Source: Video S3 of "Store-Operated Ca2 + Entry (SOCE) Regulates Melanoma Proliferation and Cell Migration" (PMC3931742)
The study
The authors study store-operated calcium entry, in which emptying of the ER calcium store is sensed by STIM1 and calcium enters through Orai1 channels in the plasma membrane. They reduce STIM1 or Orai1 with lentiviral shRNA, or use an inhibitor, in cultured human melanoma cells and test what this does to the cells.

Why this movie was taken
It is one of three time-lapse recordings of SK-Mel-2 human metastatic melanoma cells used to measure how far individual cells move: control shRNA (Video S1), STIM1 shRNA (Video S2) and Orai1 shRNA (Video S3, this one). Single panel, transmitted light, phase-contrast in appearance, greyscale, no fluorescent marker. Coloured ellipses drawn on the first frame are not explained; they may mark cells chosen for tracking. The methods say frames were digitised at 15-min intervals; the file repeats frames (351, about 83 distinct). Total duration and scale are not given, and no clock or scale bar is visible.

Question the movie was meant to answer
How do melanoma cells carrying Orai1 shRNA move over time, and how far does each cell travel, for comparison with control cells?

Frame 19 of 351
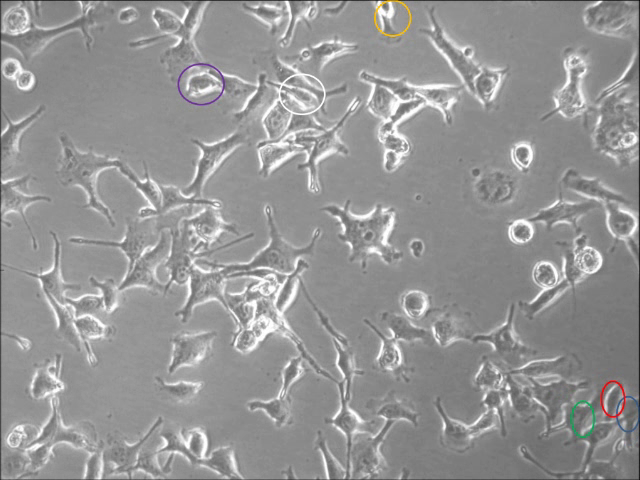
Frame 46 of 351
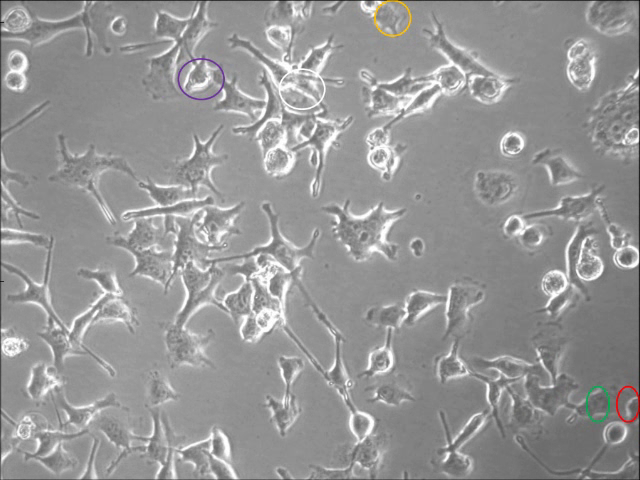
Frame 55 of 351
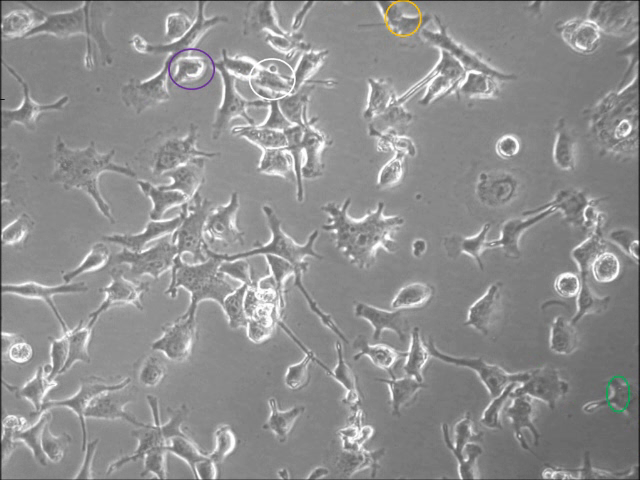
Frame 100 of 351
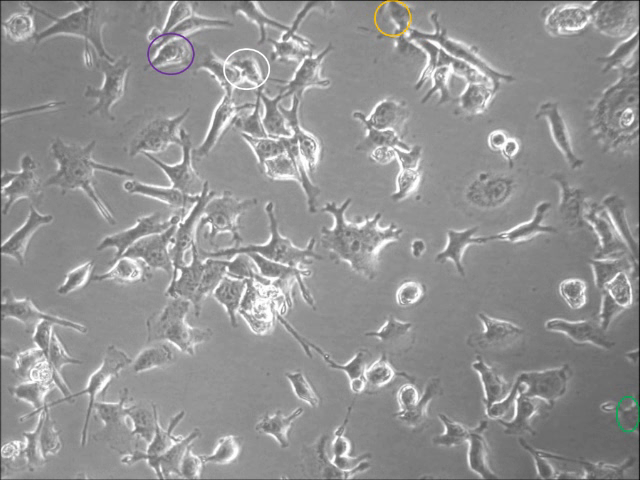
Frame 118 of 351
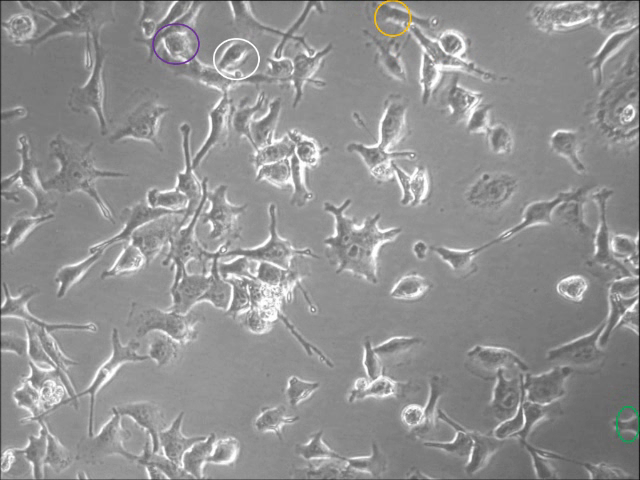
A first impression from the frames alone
A cell stays rounded for about nine recorded steps before an apparent division. Seen: in corrected image order (46, 64, 73, 55, 91, 82, 100) this cell stays round from about 19, then shows two lobes, then two unequal touching bodies at 100-109, and gives way to flatter cells by 118. At the stated but unverified 15 min per step, that is roughly two hours of rounding. Known: mitotic rounding in many cultured lines is usually shorter, and calcium handling is altered in mitosis. Inference: mitosis may be prolonged in this cell, perhaps through low store calcium, poor respreading or the selection conditions. Neighbouring rounded cells at right also persist, though their identities are less certain. The study asks about migration, so prolonged rounding would be a separate phenotype that also lowers measured travel.

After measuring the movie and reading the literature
One slow cell division, also seen in controls
One melanoma cell lacking Orai1 stayed round for about eight recorded images before dividing, but 10 of 13 divisions in that movie took two or three, and one of three measurable control divisions was also slow, so this movie gives no sign that losing Orai1 prolongs division.

What could not be tested comes first: there is no DNA marker, no visible clock, one field per condition, and only three control divisions with a visible start. Scoring was by eye and not blinded.

A melanoma cell entering division lets go of the dish, becomes a bright sphere, cleaves and spreads. The first reader saw one Orai1-knockdown cell stay round unusually long and proposed that low calcium entry prolongs mitosis.

The observation holds. The movie has 39 distinct images with a few out of order; rebuilding the order from whole-field similarity gives the reader's sequence. The cell is compact with a tail at frames 1-28, a clean sphere at 37, 46, 64, 73, 55 and 91, cleaving at 82, two bodies at 100, and flattening by 109-118. That is eight rounded images, six by a strict count, or 1.5-2 h at the stated 15 min.

The interpretation is not supported. Strips of bright round cells in all three movies gave 13 scorable Orai1 divisions, of which 10 took two or three rounded images. An automatic halo score also puts 10 of 13 at three or fewer under four thresholds. The target is one of three slow Orai1 cells; the score makes the other two longer (8 and 5-8) than my eye did (6 and 5).

In the control, one of three divisions was slow: a cell goes from star-shaped at frame 46 to round at 55, stays round for eight images and cleaves at 127, with a duplicate image removed. Its halo is dim: scaled to its own brightness the score gives 7-8 images, but fixed thresholds give 5 or none, and an outline measurement failed there. Slow fractions of 3 of 13 and 1 of 3 cannot prove equality, but nothing points to longer rounding with Orai1 loss (p = 0.23, in the shorter direction).

A persistent round neighbour turns irregular without visibly cleaving, so it is a different event.

The paper uses these movies only for travel distance (Fig. 5D) and finds SK-Mel-2 cell number unchanged by Orai1 shRNA. The nearest opened paper links ORAI1 to mitotic microtubule dynamics in HeLa cells, but cites canonical store-operated entry as inactive in mitosis. Another gives 52 min as median HeLa mitosis.

STIM1 divisions looked slower than Orai1 ones (median 5, n = 6, against 3; p = 0.04 uncorrected) but not slower than control. The cause of the slow cases is untested. Ordinary variation in division timing is the best reading, and the finding should score low.

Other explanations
1. Orai1 loss prolongs mitosis (about 6%). For: 3 of 13 slow Orai1 cells. Against: Orai1 values are not longer than control (p = 0.23, direction shorter, n = 13 and 3); SK-Mel-2 cell number unchanged by Orai1 shRNA (Fig. 4A); PMC7564071 cites canonical store-operated entry as inactive in mitosis.
2. Part of the rounded time is a poorly spread cell before mitosis (about 35% as a contributor, compatible with the best explanation). For: tail and teardrop at frames 1-28, full sphere only from 37. Against: still 6 full spheres.
3. A dying or arrested cell (about 3%). For: irregular bodies at 82. Against: cleavage and two flattening bodies. A round cell at (567,270) that turns irregular without visibly cleaving looks different.
4. Repeated or shuffled frames (about 2%). Order rebuilt from pixels; only distinct images counted; the control's duplicate (118 = 145, r = 1.00) removed.
5. Interval not 15 min, or different between movies (not testable; about 9% that it alters the comparison).

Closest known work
Nearest: PMC7564071 (opened by search words). Kv10.1 and ORAI1 in mitotic HeLa cells; ORAI1 block lowers calcium oscillations and microtubule dynamics; 120 min is called roughly the whole M phase; canonical SOCE is cited as inactive in mitosis. Same: Orai1 and mitosis. Different: HeLa, acute block, no rounding time after Orai1 knockdown in the passages read.
PMC3180452 (opened by search words): HeLa H2B-GFP mitosis, median 52 min. Same: single-cell mitotic timing. Different: nuclear marker, no calcium perturbation.
PMC7423972 (opened by search words): rounding review, background only.
PMC3772818 (abstract only): Orai3 knockdown arrests lung cancer cells in G0/G1.
Left as new: only the descriptive rounding counts in SK-Mel-2; no new biology.

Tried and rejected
Automatic ring detection and linking alone merged dying, clustered and dividing cells, so strips were scored by eye. The ring score drifted in crowds (0-1 for O4 and O12) and missed the dim control cell at fixed thresholds. Outline segmentation of that control cell failed beside the edge and a neighbour. Cells already round at the first image without a visible onset, cells ending at the last image, and cells that died were left out of main counts; O2 may have been partly round at image 1. I withdraw the wording that the control cell matches the target 'image for image' and that 'at least' 10 of 12 others were short. Literature searches found no report of Orai1 knockdown and rounding time, which cannot prove absence.

